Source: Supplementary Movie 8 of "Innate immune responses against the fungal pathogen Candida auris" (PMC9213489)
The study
The authors compare how host cells respond to two fungal pathogens, Candida auris (strain BJCA001) and Candida albicans (strain SC5314), in cell culture and in mice. Part of the work looks at how the fungi interact with human epithelial and endothelial cell lines.

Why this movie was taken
It belongs to a set in which each fungus is filmed with several human cell lines. Here live wild-type C. albicans is co-incubated with A549, a human adenocarcinoma epithelial line; a companion movie shows C. auris with the same line. Fungi were added as live yeast. The view is a single grey panel that appears to be transmitted light; no fluorescent marker is described. The recording covers 5 h in total; 1 s of video (20 frames) equals 20 min, so frames are about 1 min apart. No clock or scale bar is visible, and magnification and fungus-to-cell ratio are not stated for this movie.

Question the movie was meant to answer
How do the fungal cells and the A549 cells behave and interact during co-incubation, and are any fungal cells taken up?

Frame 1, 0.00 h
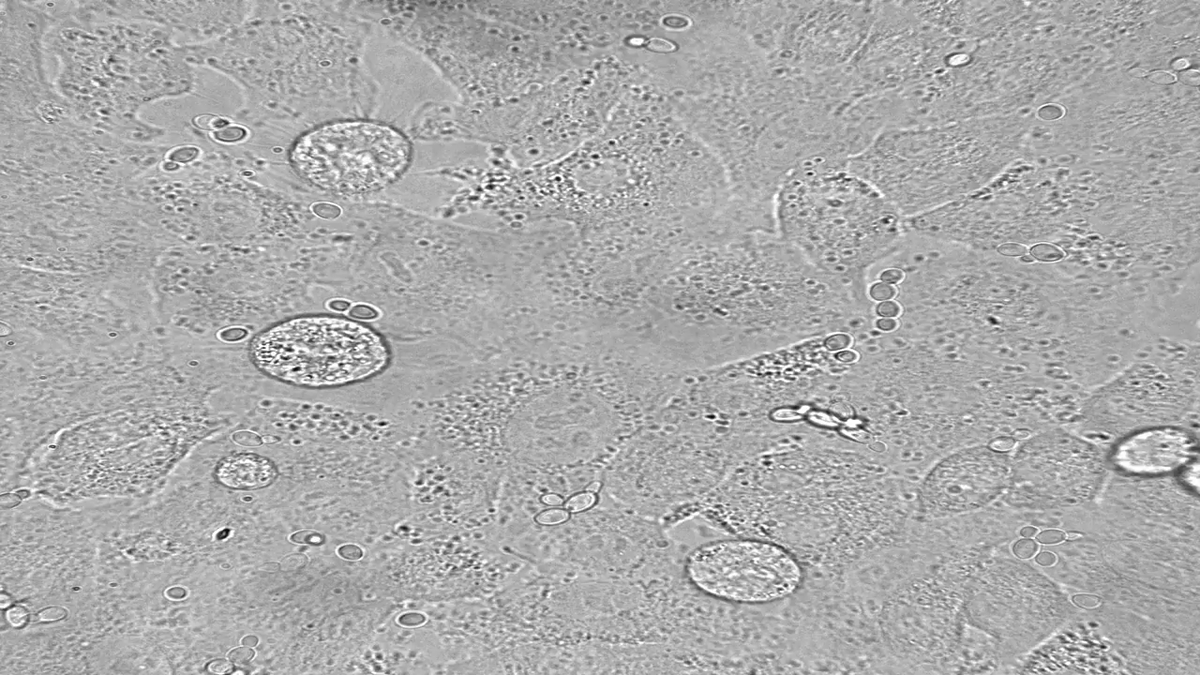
A549 cells, a lung adenocarcinoma line with alveolar type II features, form a nearly continuous epithelial sheet onto which live *C. albicans* yeast have just been added. Most host cells are well spread and look intact: their thin lamellae meet at faint borders, and refractile granules, probably lipid droplets, lysosomes or lamellar-body-like vesicles, crowd around some pale nuclei. A few cells have rounded up into granular spheres; these could be mitotic, loosely attached or dying, and so early in the co-incubation they need not reflect fungal damage.

The fungus is still overwhelmingly in its yeast form. Smooth oval cells sit singly, as mother–bud pairs, in a row of four and in small clusters, which suggests recent budding growth. One cluster carries a narrow, tapered projection that may be an early germ tube.

In other work, warmth, serum and contact drive *C. albicans* into hyphal growth, exposing adhesins such as Als3. Hyphae can then enter epithelia by induced endocytosis or by pushing in actively, and candidalysin can damage host membranes. The movie tests whether these epithelial cells take up yeast or are overgrown by filaments. Several yeast overlie or touch A549 cells, but transmitted light alone cannot show whether any are inside.

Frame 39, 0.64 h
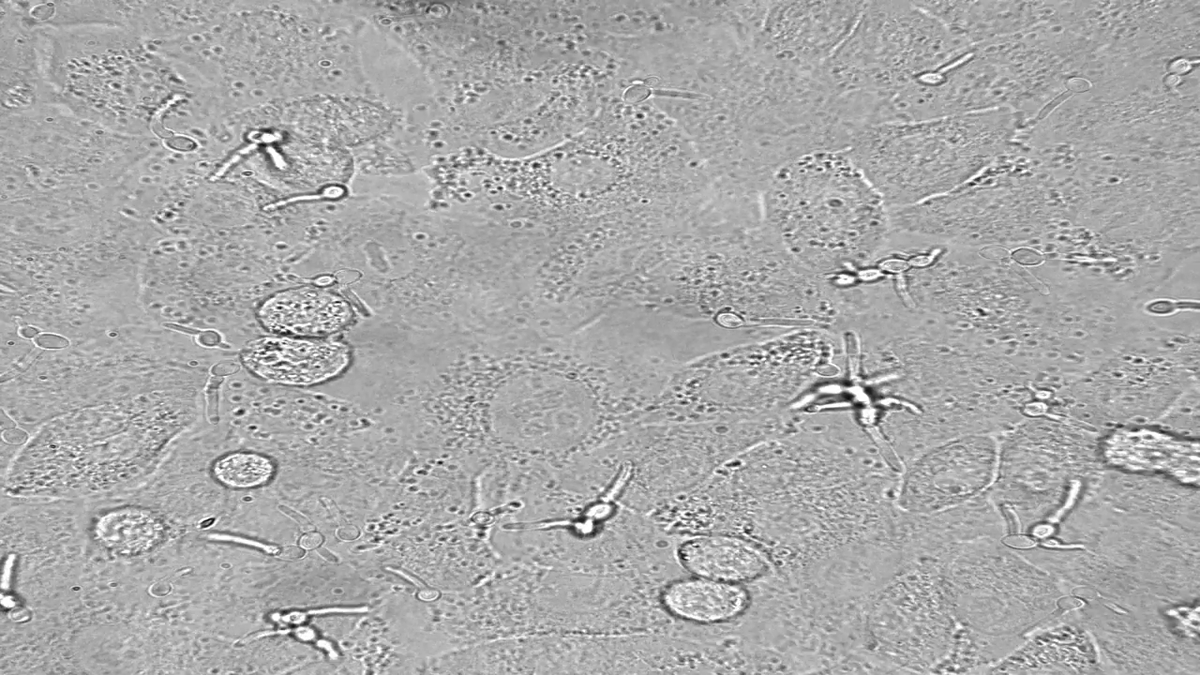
*C. albicans* has switched from budding to filamentous growth almost in unison. Small bulges on some yeast at about 0.1 h have become parallel-sided germ tubes, commonly two or more yeast lengths long, while the mother cells remain oval. Such polarised extension probably reflects Ras–cAMP/PKA signalling and Cdc42-directed secretion at the tip. Clustered cells send tubes outward, forming a star.

The A549 cells keep proliferating. Three of the large rounded cells were mitotic, which settles that earlier uncertainty: they elongate and cleave between about 0.2 and 0.4 h. The middle one blebs during cleavage, then smooths into two daughters, as expected of cortical tension in cytokinesis rather than death. The uppermost pair is already flattening with fungi against it, so contact has not blocked division or respreading. The small sphere persists undivided; its state remains unclear.

Germ tubes cross host cells, but many fungi still shift position, suggesting loose attachment. No uptake is evident, and the sheet looks intact.

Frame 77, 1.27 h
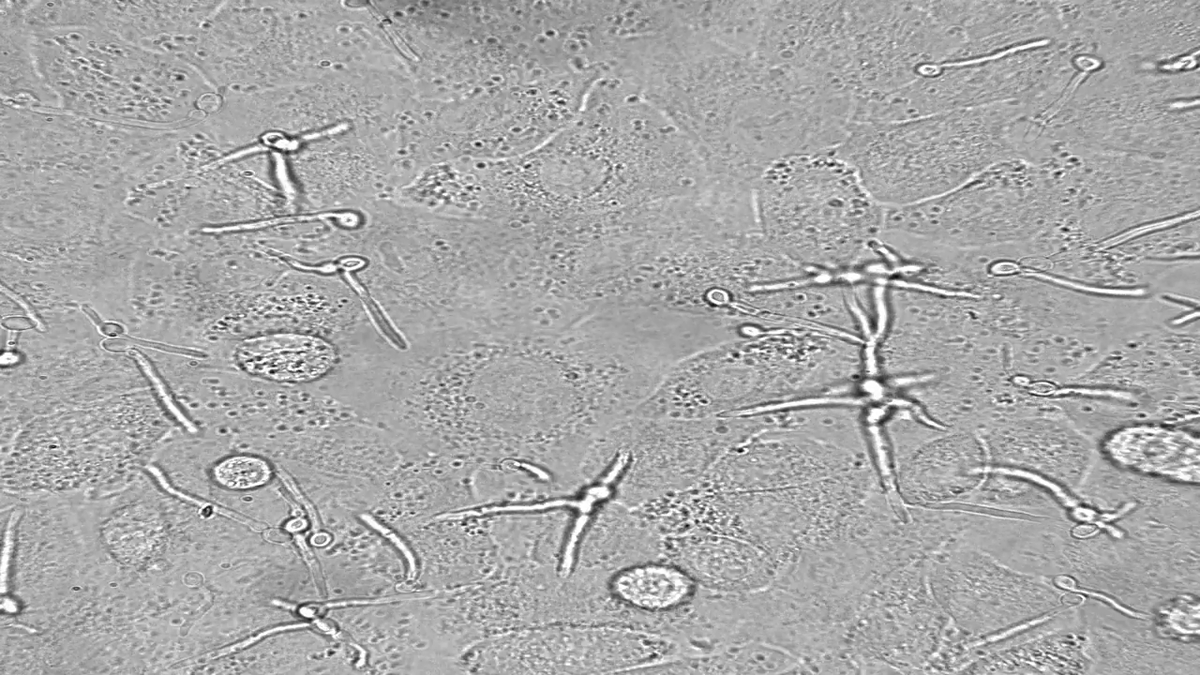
*C. albicans* is now in sustained hyphal growth. Nearly all filaments have lengthened, many roughly doubling, by steady extension while the mother yeast stay about the same size. That pattern fits apical growth, with secretion and wall synthesis concentrated at the tip. The row-like cluster sends a filament toward the star-shaped one; by about 1.1 h their hyphae overlap, beginning a network. Crossing need not mean fusion.

Attachment remains uneven: the large clusters barely move, but one yeast swings across a granule-rich A549 cell while its filament stays near the star, so its mother cell is not firmly held or clearly internalised.

Host daughters respread unequally. In both still-rounded pairs the upper daughter flattens by about 0.95 h, whereas its sister stays spherical. Delayed adhesion is the simplest explanation, though damage cannot be excluded. The rounded cell at lower left also flattens, while the small sphere persists. The sheet shows no gaps or widespread lysis, and hyphae crossing cells do not prove invasion.

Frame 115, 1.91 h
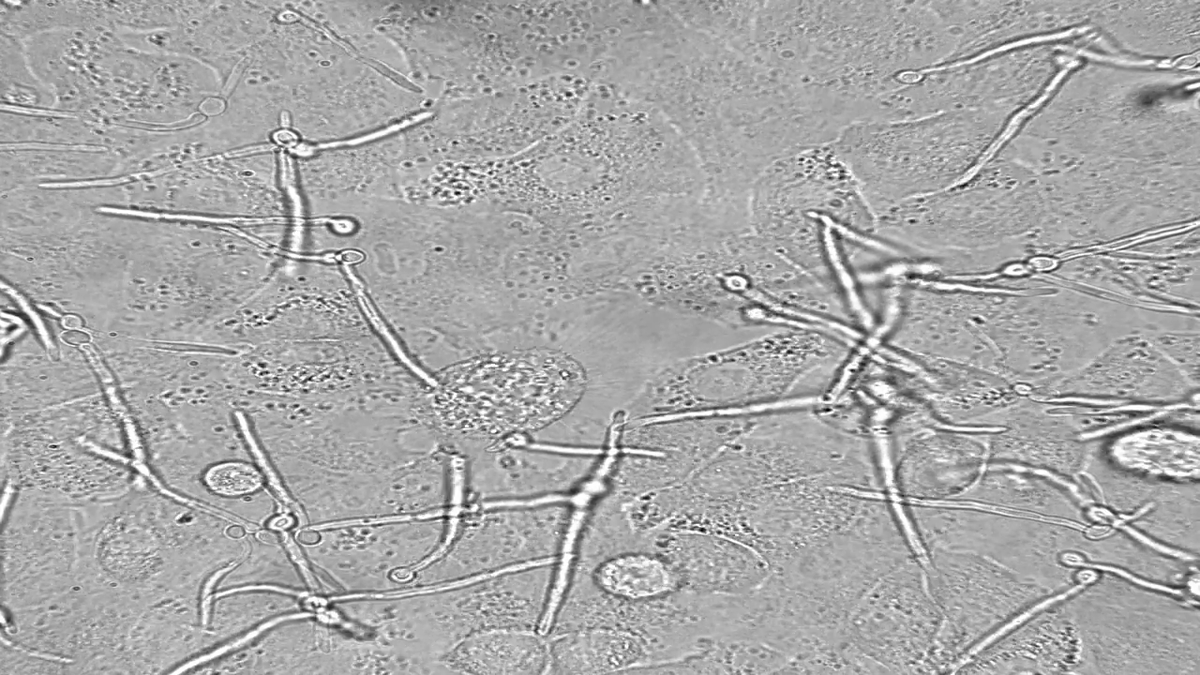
*C. albicans* continues apical hyphal growth, and lengthening filaments now cross between formerly separate clusters. New tubes also emerge from the mother yeast, adding growth sites to the mesh.

The A549 cells remain dynamic beneath it. At the lower edge, an oval cell cleaves between about 1.6 and 1.8 h into two daughters, despite a hypha reaching their cleft. The rounded sister on the left respreads by about 1.6 h, supporting delayed adhesion there; the lower-middle one remains round. Near the centre, a spread cell retracts from about 1.6 h into a granular oval. A hypha touches its edge, so injury is possible, but mitotic rounding fits equally well; cleavage would decide.

At lower right, a rounded cell and its attached filament shift together and return, suggesting firm adhesion. One hypha fades inside a curved host margin with little visible tip advance, making invasion possible, though a focus change could explain it. No yeast is clearly engulfed.

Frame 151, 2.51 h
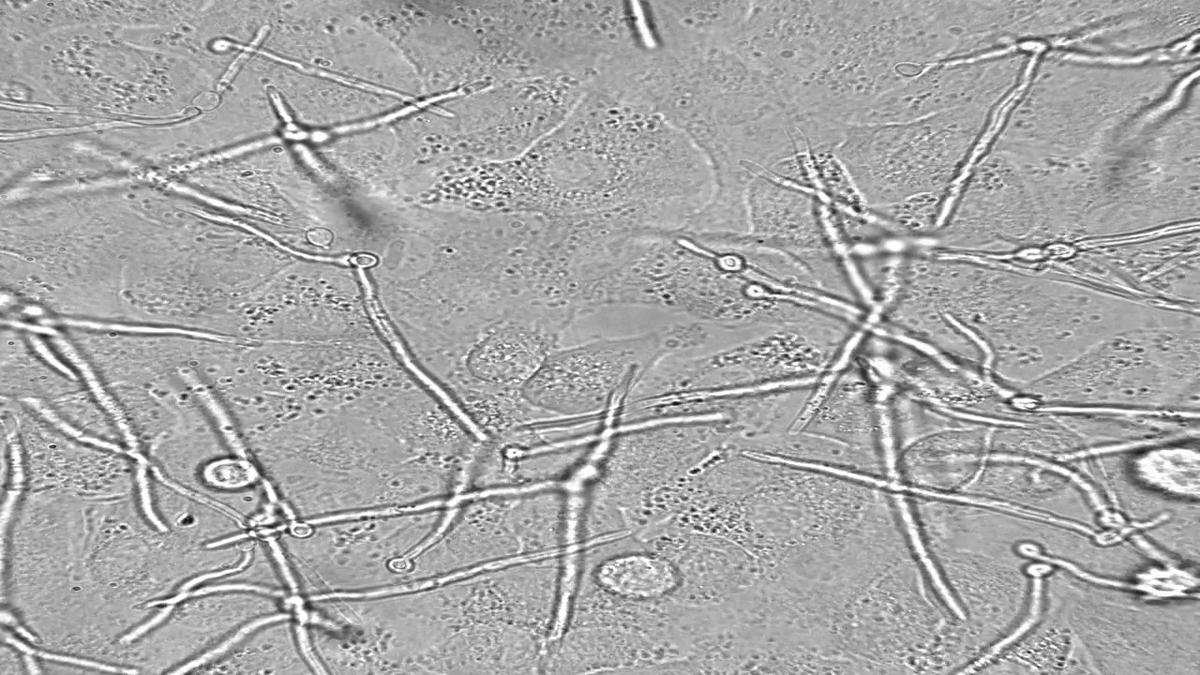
The retracting A549 cell near the centre was entering mitosis, which resolves the previous note's uncertainty, but it does not divide simply in two. It becomes a compact sphere by about 2.1 h, breaks into four blebbing lobes by 2.2 h, and by 2.4 h leaves two pale, outlined daughters plus at least one more separately bordered cell around the hypha, where two granule clusters lie. At least three daughters, possibly four, fit a multipolar mitosis; in other work cancer cells occasionally divide in three or more directions (PMC2289843). A hypha lay among the lobes throughout. It did not stop division; whether it influenced the cleavage is a guess. The lower-edge daughters have respread, while the lower-middle sister and the small sphere stay round.

A second host cell, beneath the star-shaped cluster, rounds up over about 25 minutes until 2.3 h. A cleft then appears to cut in from one side and the outline flattens, leaving two separate granular patches. Division is the likeliest reading, though hyphae hide part of it.

*C. albicans* keeps extending apically and the mesh thickens, with some filaments swinging abruptly. The hypha at the curved host margin still fades inside it, leaving invasion unproven; no engulfed yeast is evident.

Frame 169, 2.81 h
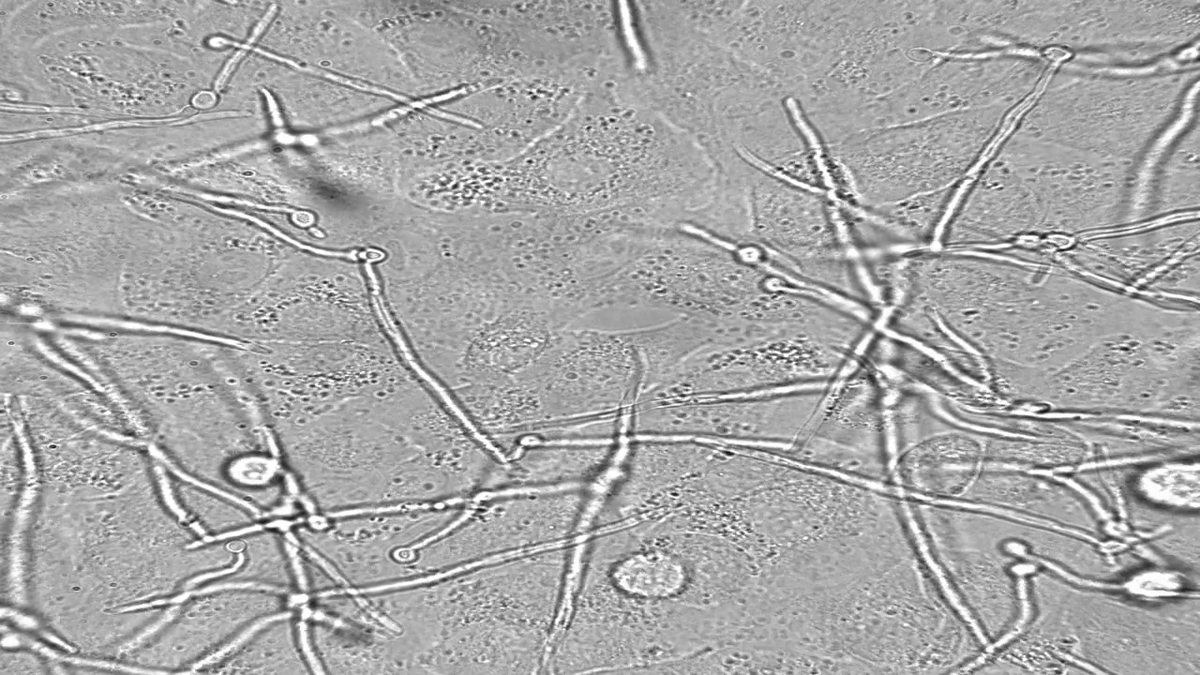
*C. albicans* continues its apical growth and adds another growth site: a short tube appears beside the paired mother yeast at the right, joining a mesh that now bridges most clusters. Near the centre, one hypha elongates steadily from its yeast until it crosses the long filament coming from the right. Other changes are too abrupt for growth: above the star, a filament suddenly comes into view between about 2.66 and 2.71 h, probably by swinging or tilting into focus.

The central A549 daughters keep flattening. The right-hand one blends into the sheet, the left-hand one keeps a faint oval outline, and the third is now little more than a granule cluster beside the hypha, so the products of the multi-way division re-adhere beneath the hyphae. The lower-middle sister stays round against her spread twin. The small sphere shifts with the neighbouring hyphal cluster, suggesting that the fungus tethers a weakly attached cell.

At the curved host margin, the hypha's shaft bends and shifts while its faded end stays put. That fits a held tip, through adhesion or invasion, but does not show entry. The patches under the star stay flat, and no yeast is visibly engulfed.

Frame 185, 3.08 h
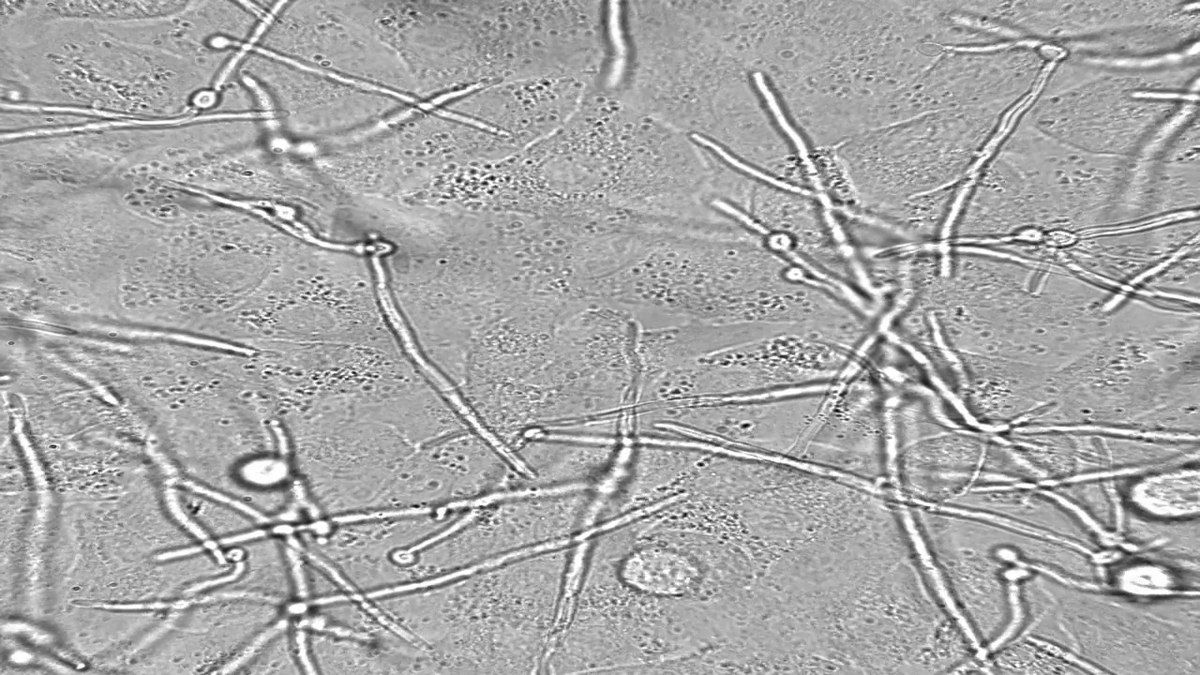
*C. albicans* is still extending its hyphae apically while the mesh rearranges. The filament descending from the upper-right mother yeast reaches the horizontal hyphae, then lengthens steadily past them, so contact does not stop its tip. A short projection also emerges beside the star's lower-right arm, either a side branch or a mother yeast's tube turning into view. Two mother yeast on the star's left drift steadily toward its centre with their filaments, probably moved by growth within the tangle. The left-edge cluster blurs abruptly after 3.03 h, implying tilt or lift rather than growth.

The lower-middle A549 sister remains a compact, granular sphere; her rim wavers slightly but her granularity is unchanged, so there is neither respreading nor evidence of damage. Her spread twin still lies against her as a thin, pale oval. The small sphere persists, still beside its hyphae.

At the curved host margin, the formerly faded hyphal segment becomes clearer, so height or focus accounts for at least part of that fading and the case for invasion weakens. The sheet remains continuous, with no evident yeast uptake.

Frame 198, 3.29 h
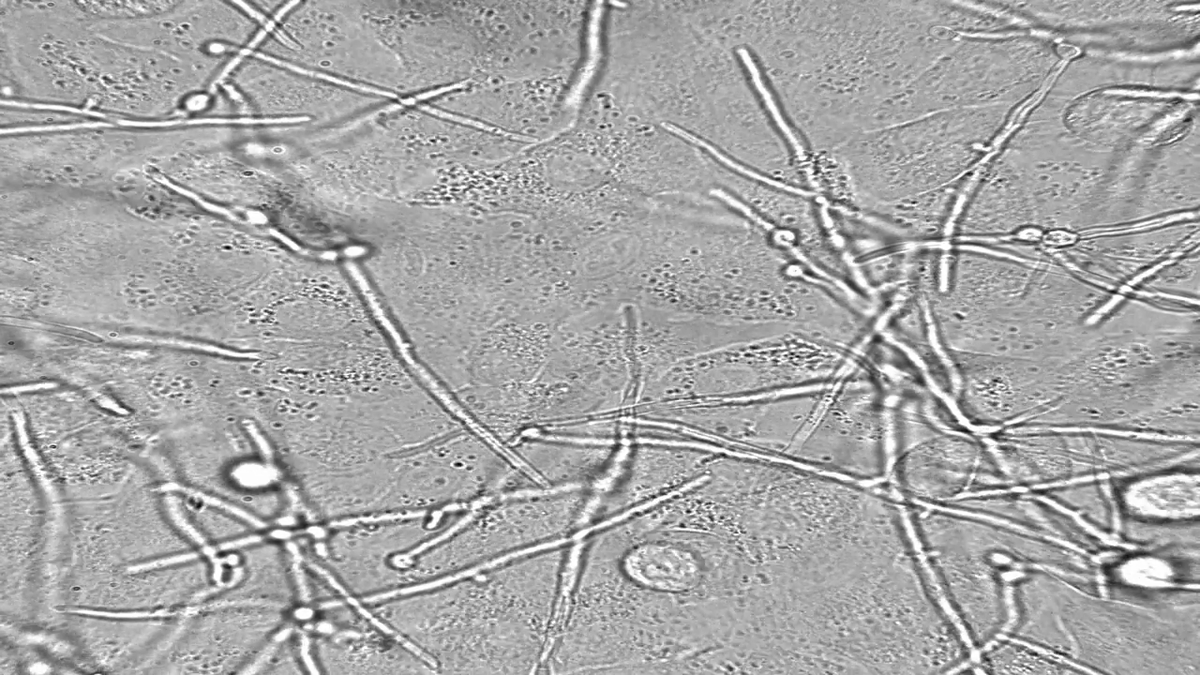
*C. albicans* keeps extending its hyphae and is probably starting to branch. Small bumps now sit on several shafts behind their growing tips, including the filament descending from the upper-right mother yeast. They are too short to tell from lateral buds. One long filament left of centre gradually straightens as its tip advances and its mother yeast moves backward, which fits growth pushing against resistance ahead of a poorly anchored mother cell.

Two more A549 cells are rounding up. At the upper right, a cell beneath crossing hyphae draws in its margin from about 3.08 h and is a granular oval by 3.2 h. At the top edge, toward the left, another gathers its granules inside a smooth, sharpening rim. Mitotic rounding is plausible for both given the earlier divisions; for the upper-right cell, hypha-induced retraction is also possible until it divides or breaks down. The lower-middle sister is unchanged: round, granular and unspread.

Dark granular material appears beside the backward-moving yeast from about 3.18 h, possibly disturbed host cytoplasm or an out-of-focus object. Elsewhere the sheet holds, with no clear yeast uptake.

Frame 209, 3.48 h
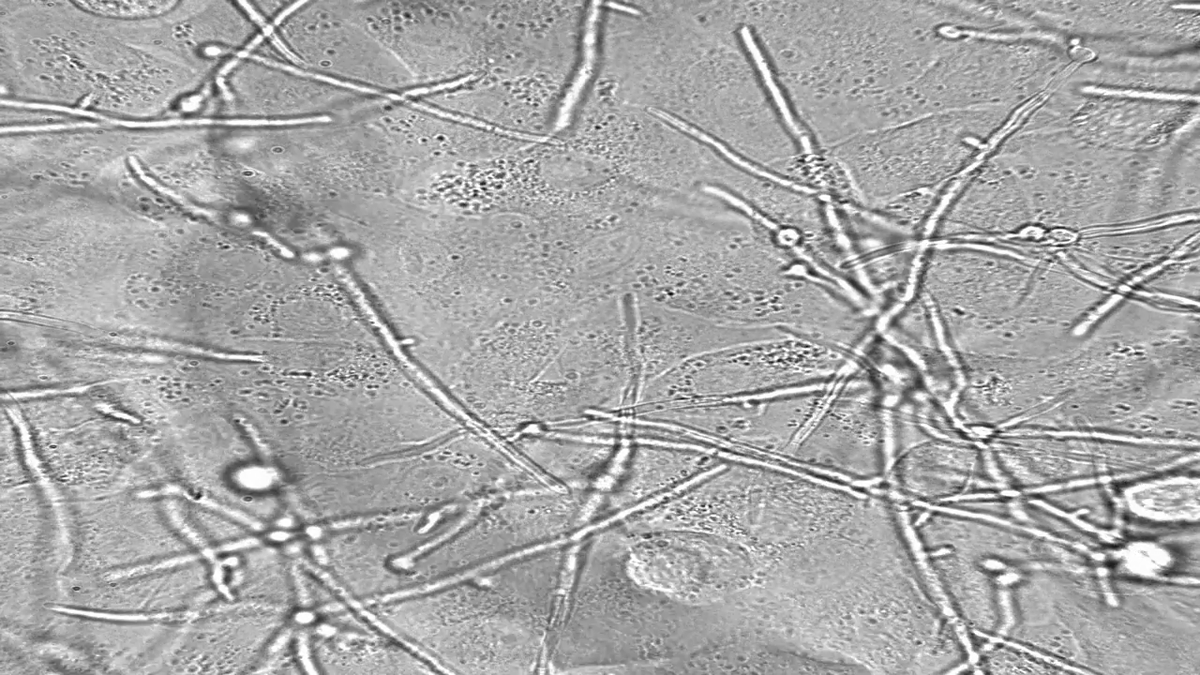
*C. albicans* is now branching: several of the earlier bumps have become short, blunt side projections, clearest on the long filament left of centre and the one from the upper-right mother yeast. New growth sites have probably been set up behind the tips, adding to continued apical extension. The left-of-centre filament still advances while its mother yeast slips backward. The upper-right filament, however, swings abruptly into the star after 3.44 h, showing it was not anchored along its length.

A549 cells are still rounding beneath the mesh. The cell at the top edge now shows a smooth, sharp, convex rim, as mitotic cells did earlier. The upper-right oval loses its crisp rim after 3.44 h and draws away from the hypha above it, without a resolved cleavage, so division, retraction and injury remain open. The lower-middle sister stays a compact sphere through 3.46 h. Her ragged look at 3.48 h coincides with an out-of-focus object shading that spot, and the pale apron beside her is her twin, which spread there by about 1 h, so neither respreading nor lysis is shown. No uptake is evident.

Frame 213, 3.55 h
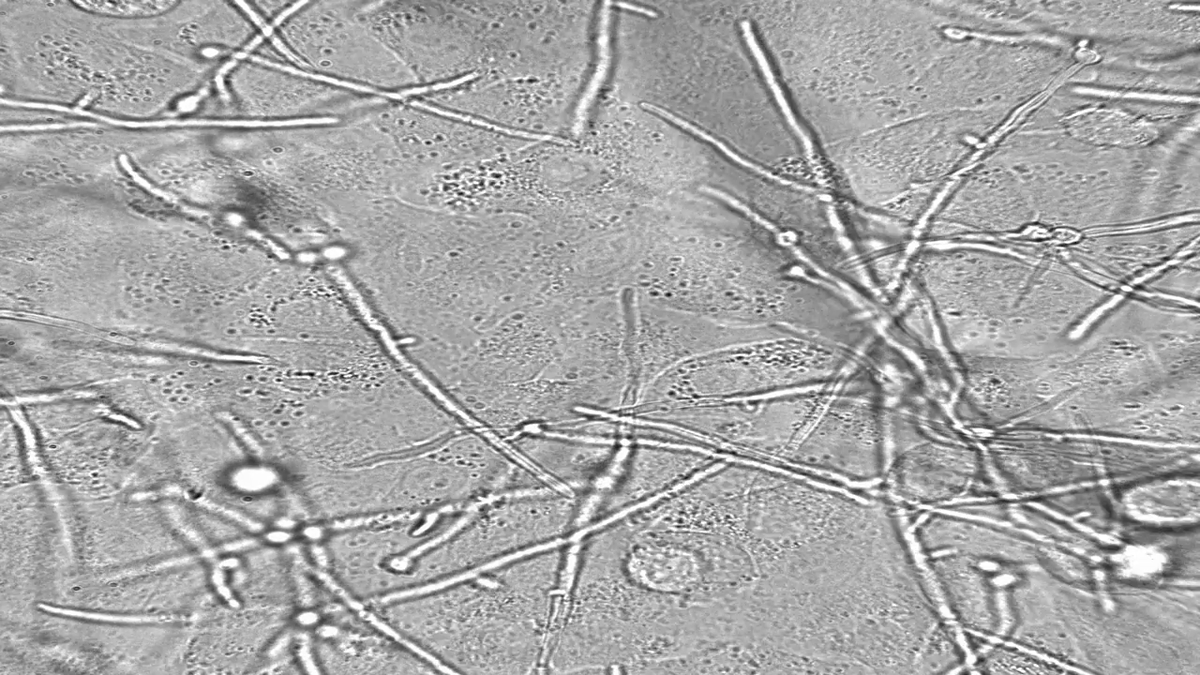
The A549 cells show no convincing membrane failure here, because the sudden changes follow a passing shadow. An out-of-focus object sweeps across the field from 3.48 h. The lower-middle sister looks ragged only while shaded; by 3.55 h she is again the same granular sphere as at 3.46 h. The pale outline beside her is her spread twin, not leaked cytoplasm. The bright rounded cell at the right edge greys at 3.55 h just as the shadow reaches it, so that is not evidence of leakage either.

The upper-right oval, which had been drawing in for nearly half an hour, does change. At about 3.51–3.53 h one end pinches, and a smaller, crisply rimmed granular cell separates from a granular strip beside the hyphae. Cleavage is plausible at this stage after rounding, although a second daughter is not resolved; contraction after injury would look similar.

*C. albicans* continues tip growth: the left-of-centre filament and its side branch lengthen slightly while its mother yeast slips back. The sheet remains spread, and no uptake is visible.

